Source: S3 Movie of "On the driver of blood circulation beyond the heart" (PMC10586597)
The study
The authors use the vitelline (yolk) blood vessel network of three-day-old chick embryos, an almost flat network floating on the yolk, to study what moves blood through vessels. They arrest the heart by injecting 3 M potassium chloride into it, film the blood in arteries, capillaries and veins, and separately test the effect of infrared radiation.

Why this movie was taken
It is part of the basic description of the vessels after cardiac arrest, here veins at the boundary of the network. Labels mark the marginal vein, which forms the outer boundary, and the posterior vitelline vein, which connects it with the embryo. White LED light, video camera, no fluorescent marker stated; red blood cells serve as natural tracers. Single panel. The stage incubator was kept at about 37 °C. The printed clock, read as min:s after euthanization, runs from 35:55 to 44:57, played at 20 times real speed. Scale bar 500 µm. The objective and any infrared lamp use for this clip are not stated.

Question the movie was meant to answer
What does the blood in these veins do during this period after cardiac arrest: is there any movement, in which direction, and does the appearance of the vessels change?

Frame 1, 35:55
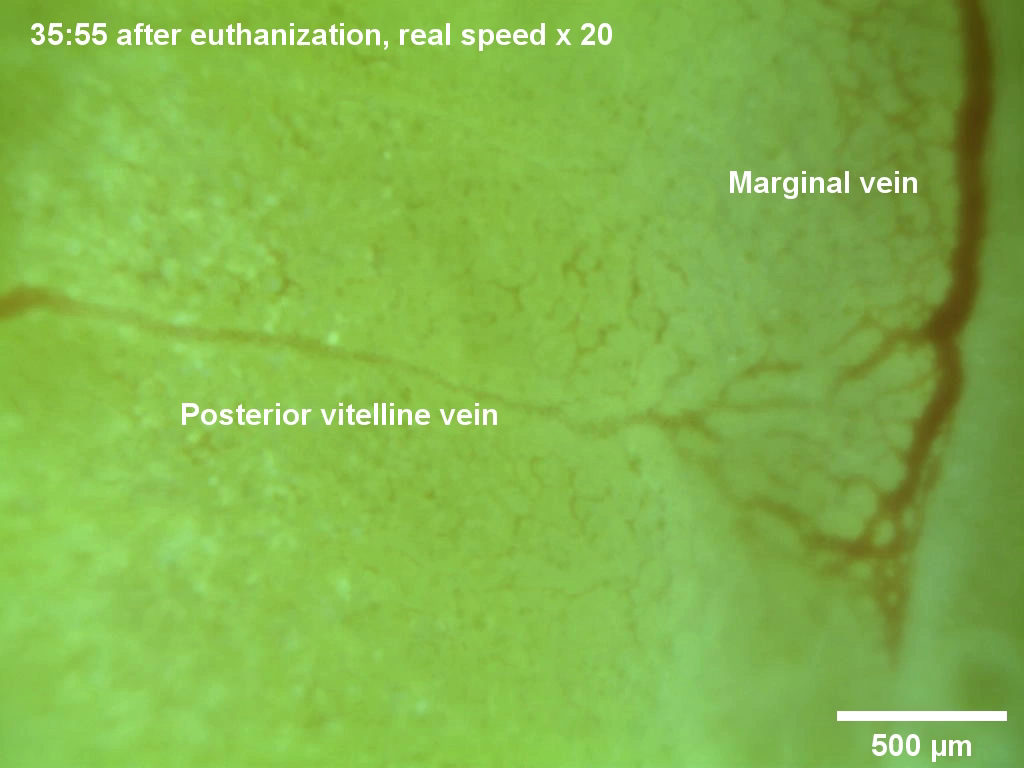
The veins filmed here are the return side of the yolk-sac circulation. In a living three-day chick, the heart drives blood through the vitelline arteries into a capillary plexus. Part of it collects in the marginal vein at the rim, and the posterior vitelline vein carries blood from there back to the embryo, along with nutrients taken up from the yolk. At this age the vessels are mostly endothelial tubes with little or no muscle, and haemoglobin in the red cells supplies the contrast.

With the heart stopped by potassium chloride, the experiment asks whether blood still moves without its pump, and which way. Residual pressure differences, recoil of the walls, slow tissue deformation or a drive arising in the vessels themselves could all move it.

Almost 36 minutes after arrest, red cells remain unevenly distributed. The marginal vein is densely filled, as are the rootlets joining it, whereas the posterior vitelline vein holds a thin, paler column that thickens toward the embryo. Many capillaries show only broken red segments, so they are probably partly emptied of cells, although focus also varies. The network therefore still holds blood and looks continuous, but a single frame cannot show whether that blood is flowing.

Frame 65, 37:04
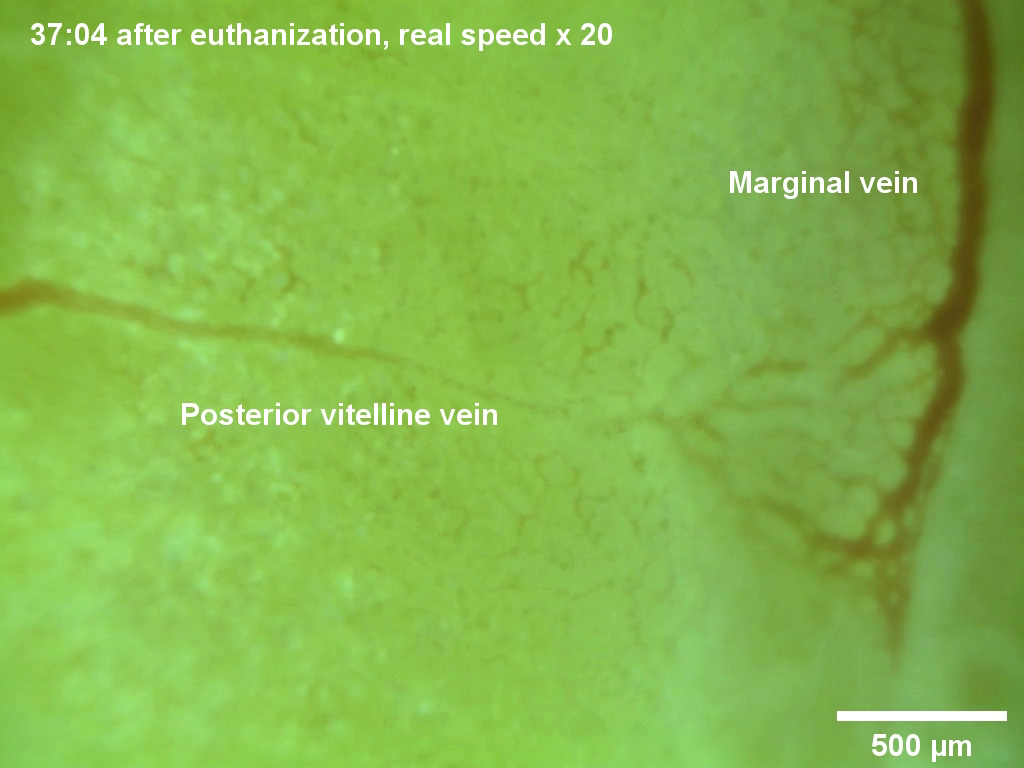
Red cells still flow through the posterior vitelline vein toward the embryo, the normal venous direction, more than half an hour after the heart stopped. Small clumps and gaps in the red-cell stream travel from the confluence of rootlets at about 19 µm per second, slow to 15 and then 10 µm per second along the vein, and creep at only 1–6 µm per second in the embryo-side column. None moves the other way.

The rim side pales because the arriving stream carries fewer cells; one cell-poor stretch can be followed along the vein over roughly 500 µm. The embryo-side column darkens and widens because cells slow down and crowd there, probably where the lumen is larger or the outflow meets resistance.

The rootlets do feed the vein. Cells approach the confluence at about 6 µm per second in the long rootlet from the marginal vein's tapering end, and at 2–3 µm per second in a middle one. The marginal vein keeps its calibre and dense filling, and motion inside such uniform packing could go unseen. Residual pressure, wall recoil and a vessel-derived drive all remain possible.

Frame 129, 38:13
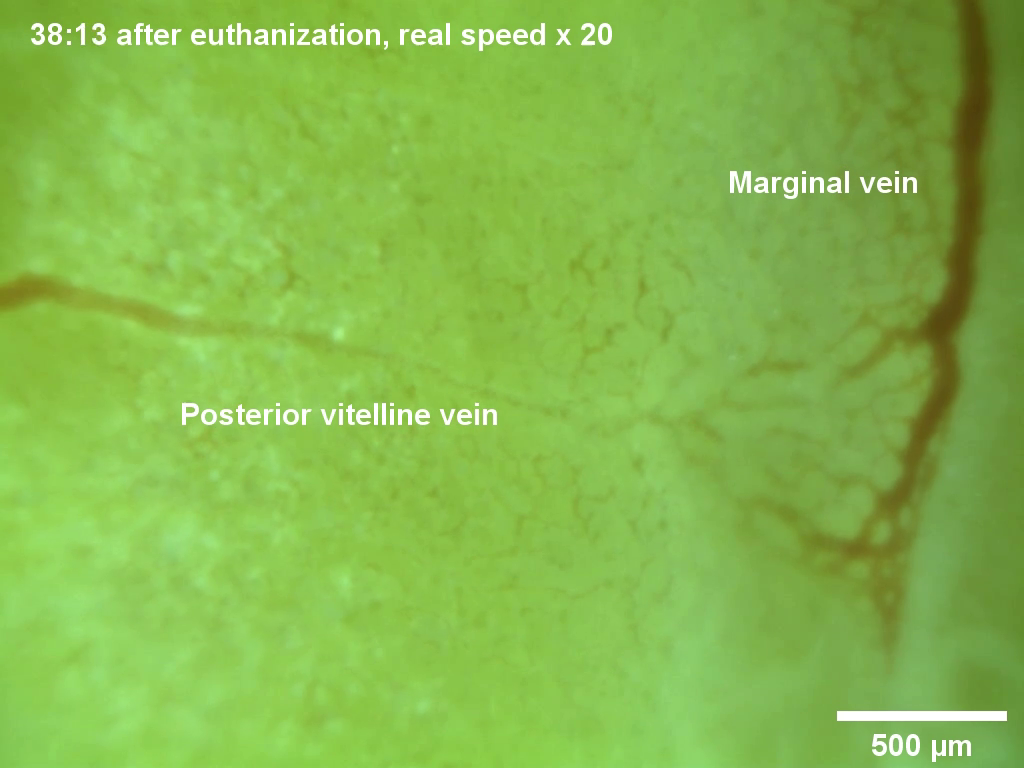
Red cells keep streaming toward the embryo and now visibly crowd together on the embryo side. Clumps leave the confluence at about 19 µm per second, pass the middle of the vein at 16, approach the column at 7 and move through its rim-side part at about 5 µm per second, slowing to 1–2 µm per second deeper in. Cells thus arrive faster than they move on, so the column darkens and widens to 50–60 µm.

The stretch on the rim side continues to pale, although cells still pass through it: the incoming stream is becoming more dilute rather than stopping. The middle rootlets also pale near the confluence, yet they still carry cells toward it at about 3 µm per second, and the long rootlet from the tapering end of the marginal vein supplies it at about 7.

The rim shifts about 10 µm toward the embryo while the middle of the vein barely moves. That is small beside the more than 1 mm travelled by cells near the confluence in these 69 seconds, so membrane deformation is unlikely to be the main carrier. Wall recoil, residual pressure and a vessel-derived drive remain indistinguishable.

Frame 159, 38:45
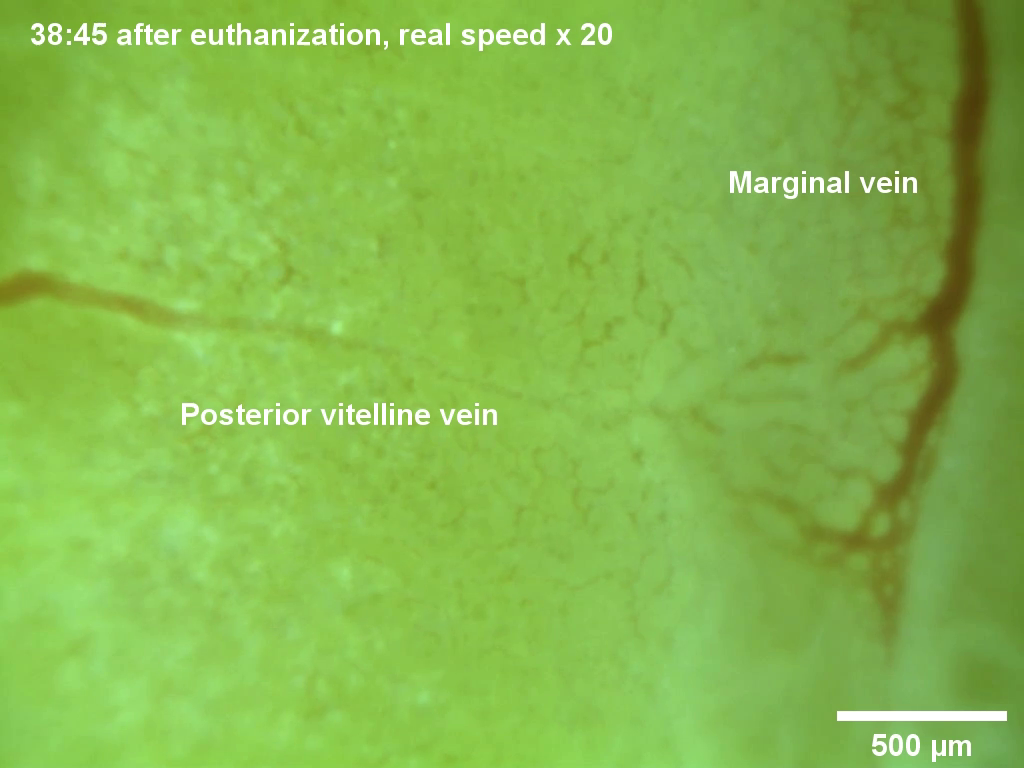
Red cells continue to reach the posterior vitelline vein from the rim and pile up at a dense column on the embryo side. In these 32 seconds clumps move toward the embryo at about 14 µm per second along the rim-side half, 6–7 µm per second just before the column, and about 2 µm per second inside its end. This slowing concentrates the cells: the column darkens, its end sharpens, and the faster, sparser stream beyond it looks like a fading thread. No reversal appears.

Supply differs among the rootlets. The long rootlet from the marginal vein's tapering end delivers cells at about 5 µm per second, and a middle rootlet at about 2, even though both look pale. One neighbouring rootlet keeps a short red-cell segment in place, separated by a pale gap from its filled stub, and nothing moves in it; its cells are probably packed or lack a pressure difference.

The marginal vein keeps its calibre and dense filling. Cells flow steadily without matching movement of the rim, so membrane drift is a poor candidate for the drive, while slow wall recoil, residual pressure and a vessel-derived drive all remain possible.

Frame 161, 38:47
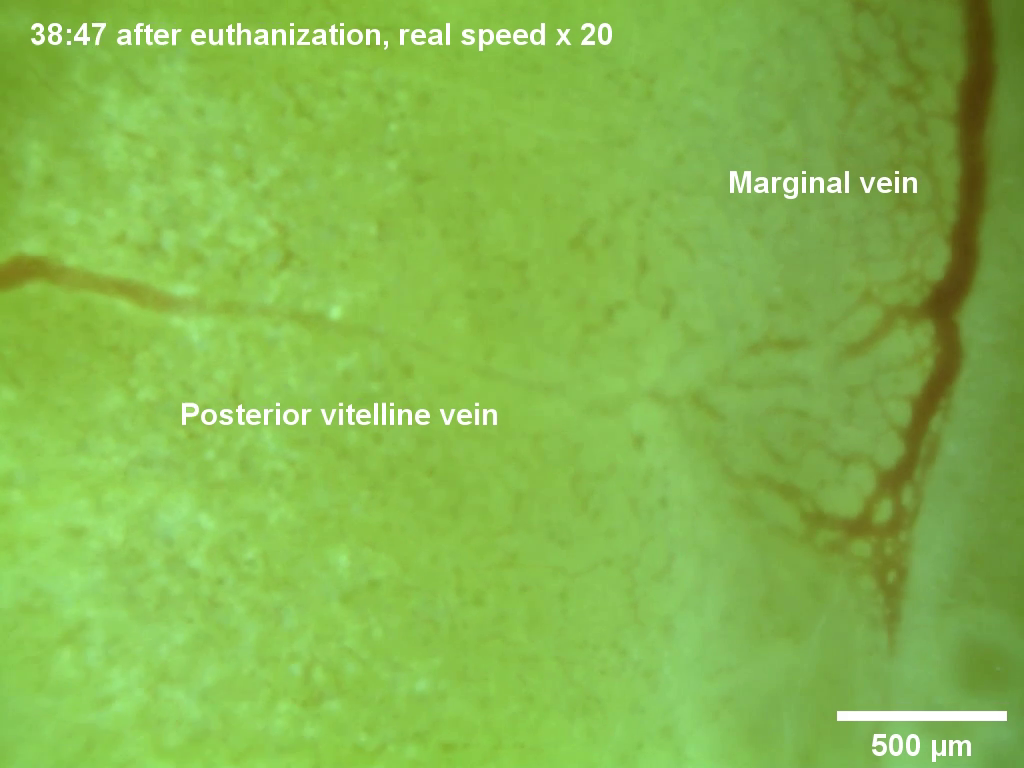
Two seconds are too short to judge the red-cell stream, especially as the tissue jumps by more than 40 µm and the focus moves from the central capillaries to the rim. At the speeds just before, cells in the rim-side vein would travel only about 30 µm. The posterior vitelline vein keeps its dense column toward the embryo and its faint rim-side thread. The whole membrane jumps together within about a second, which points to refocusing or disturbance of the preparation rather than vessel contraction, so the fading of central capillaries is not emptying.

The sharper rim shows that the marginal vein breaks up at its tapering end into a mesh of small, red-cell-filled channels around islands of tissue, with a fine channel running beside the main vein. This looks like capillary plexus only partly remodelled into a single vein, as would be expected at this age. The long rootlet that has been supplying the vitelline vein starts from this region, so the mesh gives its blood several parallel routes from the rim. The rootlet with the stalled segment lies farther along the marginal vein and stays unchanged.

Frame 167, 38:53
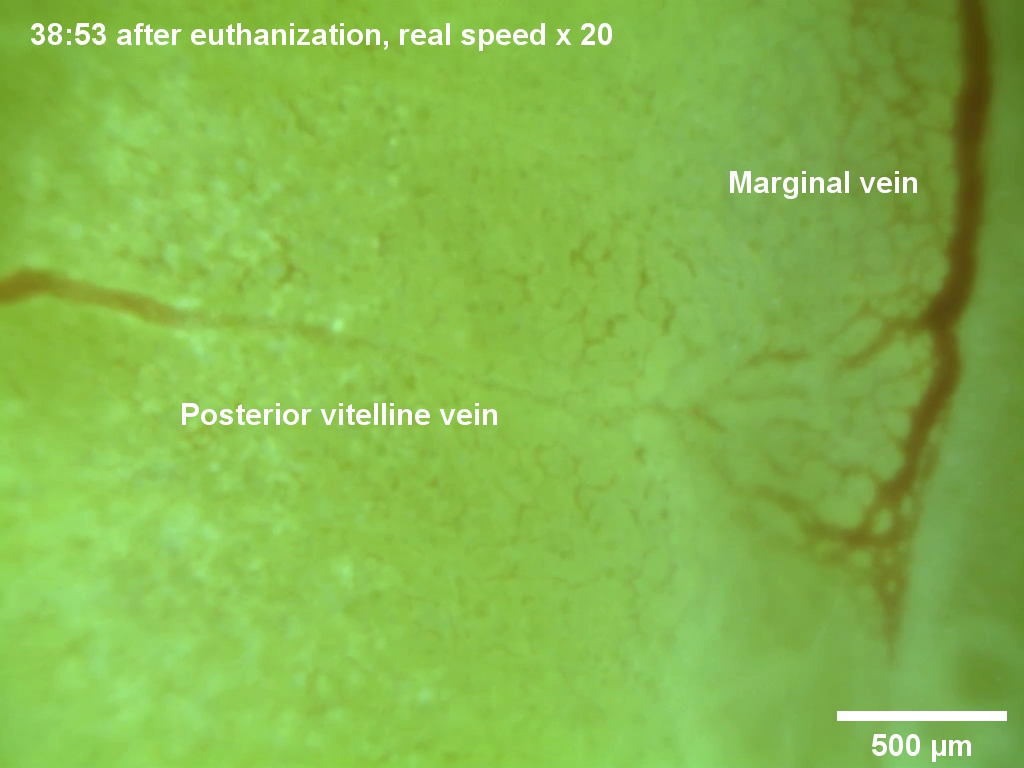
Red cells go on flowing toward the embryo while the disturbed membrane settles. Small clumps move at roughly 10–15 µm per second in the rim-side half of the posterior vitelline vein, about 6 µm per second before the dense column and perhaps 3 within its end, so the disturbance neither stops nor reverses the stream. The column's end keeps its place because cells slow and pack there, not because the blood is still. The long rootlet continues to supply cells at about 6 µm per second.

The vein and neighbouring tissue shift together by about 40 µm, mostly within the first second, and the rim by about 30. This abrupt displacement fits a compliant membrane settling on the yolk better than rhythmic or sustained vessel contraction. The blood's steady progress during it is further evidence that such displacement is not what drives the flow.

Central capillaries reappear as broken red segments in nearly the same pattern as focus returns, confirming that they had not emptied. Their cells are probably stalled. The marginal vein remains filled, and the isolated segment in the neighbouring rootlet stays put.

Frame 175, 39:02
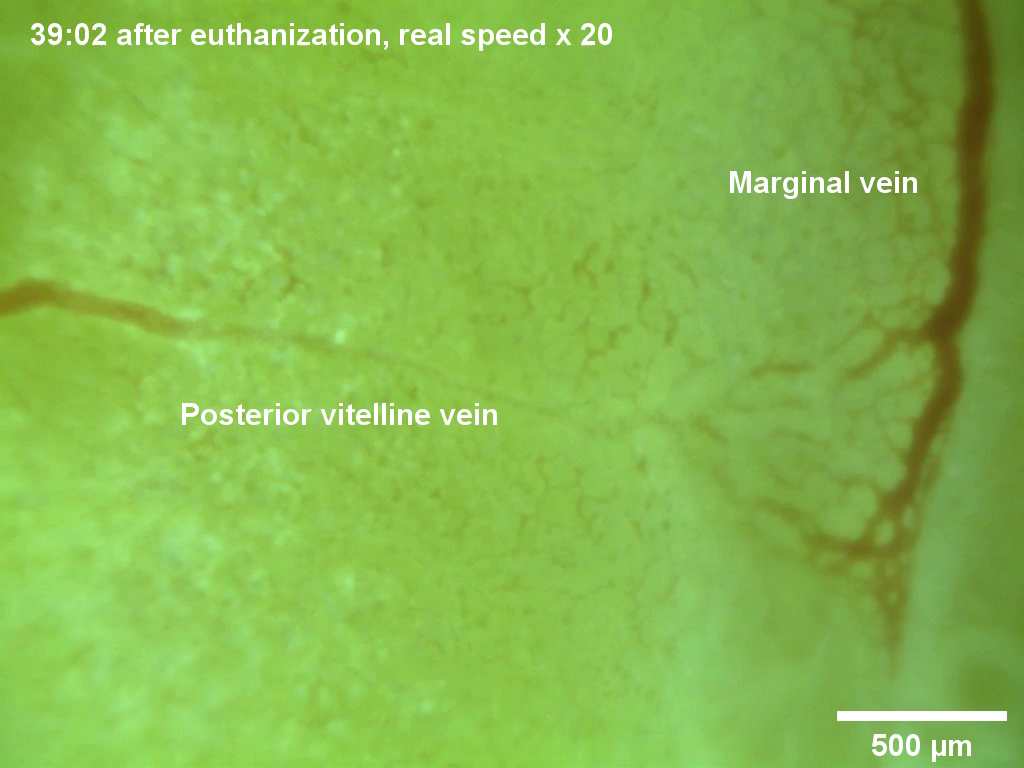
The veins keep carrying red cells toward the embryo over these nine seconds. In the posterior vitelline vein, clumps pass at about 12–14 µm per second in the rim-side half and 7 µm per second as they near the dense column, whose end stays beside the same tissue landmarks. A stationary column end with cells running into it means that they slow sharply and crowd there. The rim-side thread looks marginally paler, so the passing stream is dilute, but it is not empty.

The long rootlet from the marginal vein's tapering end delivers cells at about 8 µm per second and a middle rootlet at about 2. The stalled segment in the neighbouring rootlet keeps its length and its pale gap from the filled stub, so flow takes some rootlets and bypasses others. The marginal vein keeps its calibre and filling.

The membrane itself drifts another 30 µm or so, in small uneven steps, vein and rim together, so the settling noted earlier had not finished. The drift runs mostly across the vitelline vein, whereas the cells travel along it, which fits passive settling and leaves the cause of the flow open.

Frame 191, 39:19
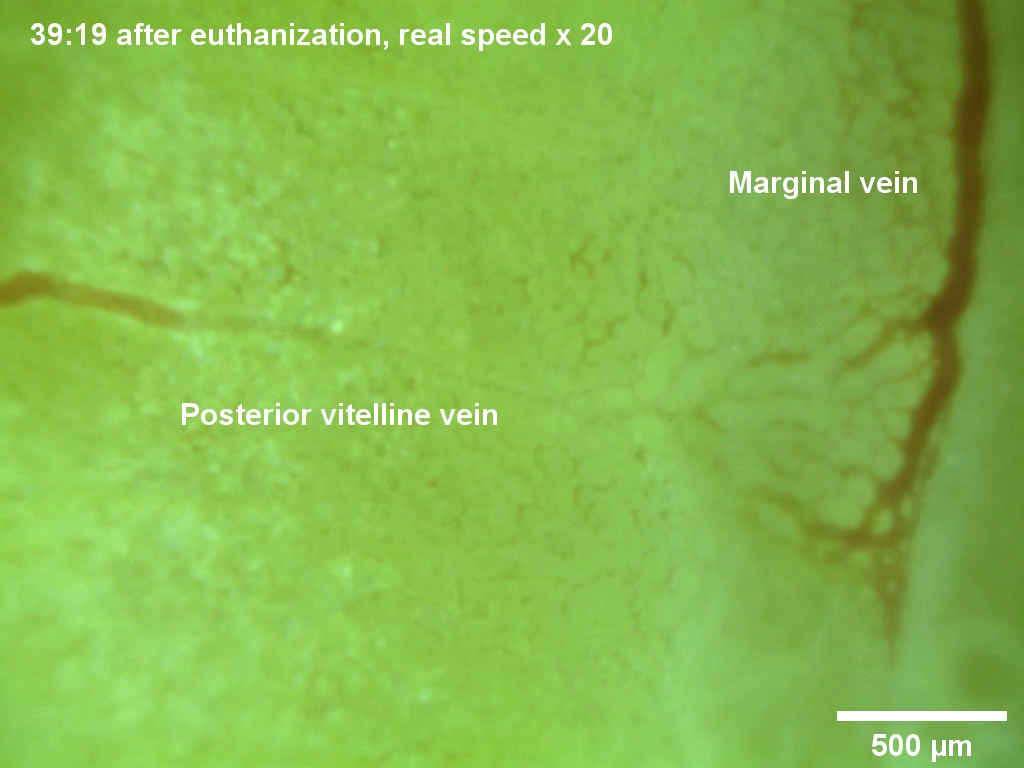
Red cells still stream toward the embryo, and the blood is at rest only where it is packed. Over these 17 seconds clumps in the posterior vitelline vein move at about 14–19 µm per second in the rim-side half and 7 µm per second before the dense column, then drop to 1–3 µm per second inside it. The column's end keeps its tissue landmarks while its interior darkens slightly, as expected if arriving cells are being stacked rather than passed on.

The long rootlet supplies cells at about 8 µm per second. The neighbouring rootlet's isolated red-cell segment keeps its length and its pale gap from the filled stub, even as the membrane moves. That strengthens the case that these cells are held in place, probably packed or lacking a pressure difference to move them. The marginal vein keeps its calibre and filling.

The membrane drifts about another 20–40 µm, mostly between 39:07 and 39:11, with vein and rim now moving together. The stream continues in one direction through this displacement, so it probably reflects settling on the yolk and is a poor candidate for the drive.

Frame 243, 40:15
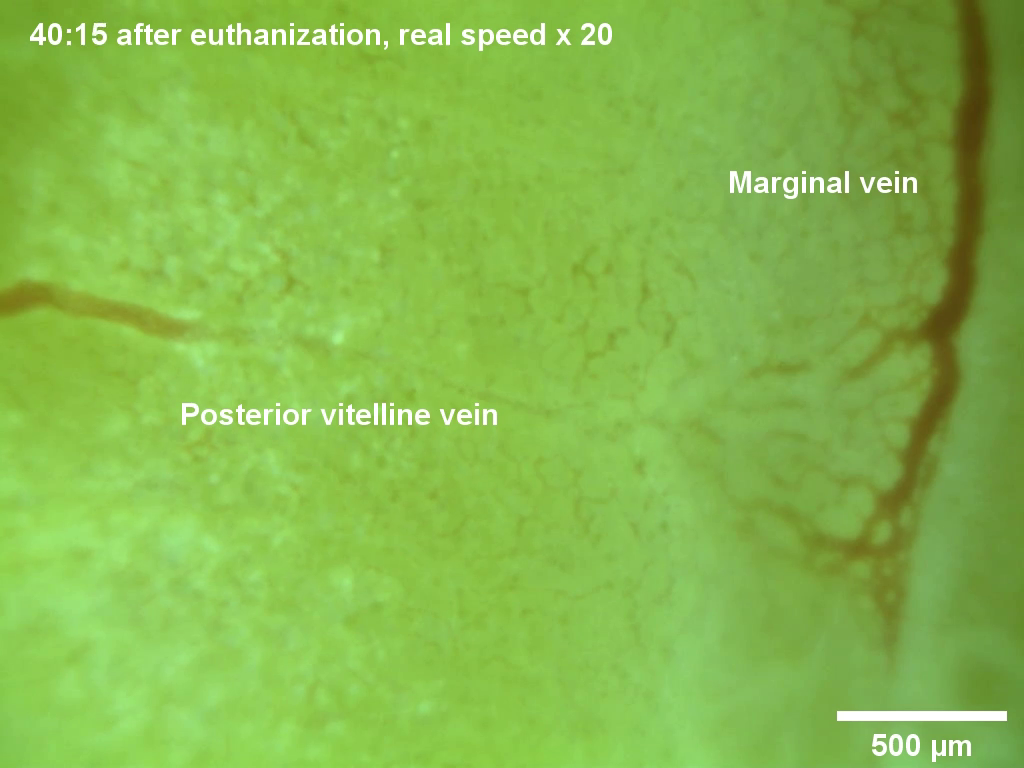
Red cells are still arriving from the rim about 40 minutes after the heart was stopped, and the jam on the embryo side begins to grow toward them. Clumps move toward the embryo at about 12 µm per second or more in the rim-side half and 7 µm per second before the column, then slow to about 1 µm per second in its end. The column's end darkens and its edge lies about 40 µm nearer the rim by the end of these 56 seconds. A boundary that moves rimward while its cells move the other way is accumulation, like the tail of a queue.

The stretch just beyond the column fades to a trace, gradually and with much of the loss late in the interval. Cells still cross it, so it has become sparse rather than drained. Neighbouring capillaries stay visible, which makes focus alone an unlikely cause.

The fork at the confluence also pales, although the long rootlet still delivers cells at about 9 µm per second and a middle one at about 4. The neighbouring rootlet's isolated segment persists and the marginal vein stays filled. Residual pressure, wall recoil and a vessel-derived drive remain possible.

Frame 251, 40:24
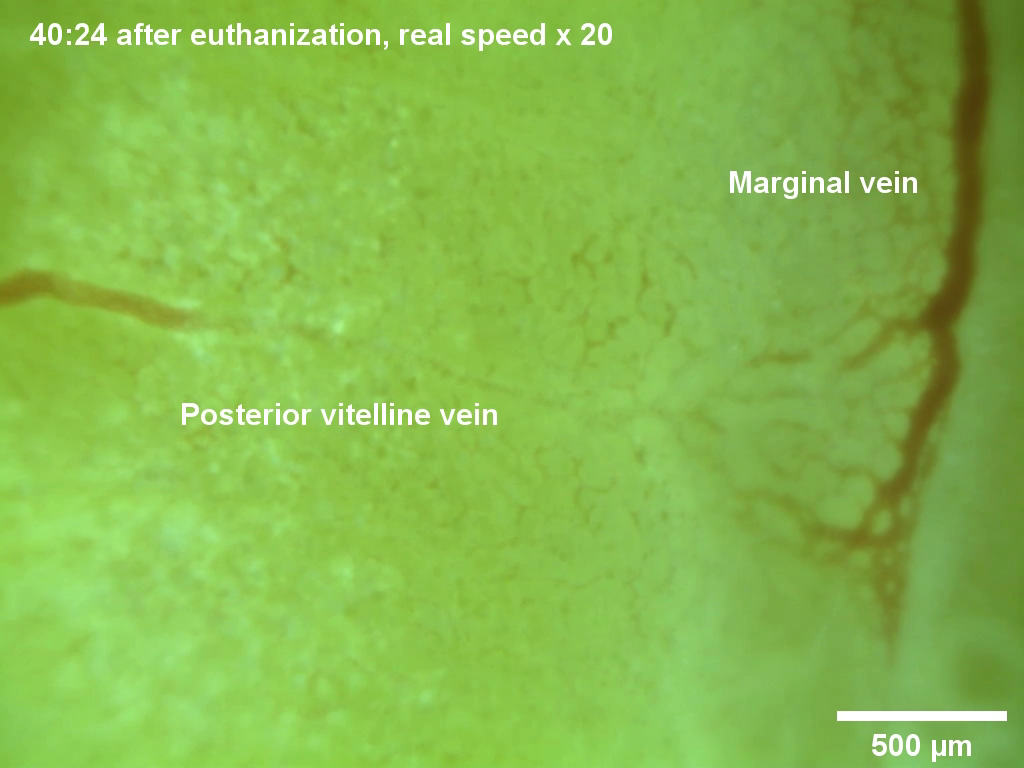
Red cells keep moving toward the embryo over these nine seconds, although the vein's outline hardly changes. In the posterior vitelline vein, sparse clumps travel at about 15 µm per second near the confluence, 7 midway and 4–5 before the dense column, whose own cells creep at 0.5 µm per second or less. The column therefore still ends beside the same tissue landmark, and the faint trace beyond it is a thin stream of passing cells rather than leftover blood. With so few cells arriving, nine seconds of stacking add too little to shift the boundary visibly.

The long rootlet supplies the confluence at about 8 µm per second. The neighbouring rootlet's isolated segment and its pale gap survive unchanged, and the marginal vein stays filled.

The membrane drifts sideways by about another 30 µm, carrying vein, rootlets and rim together. The cells travel along the vein while the tissue moves across it, which again supports passive settling of the membrane but does not identify what drives the blood.

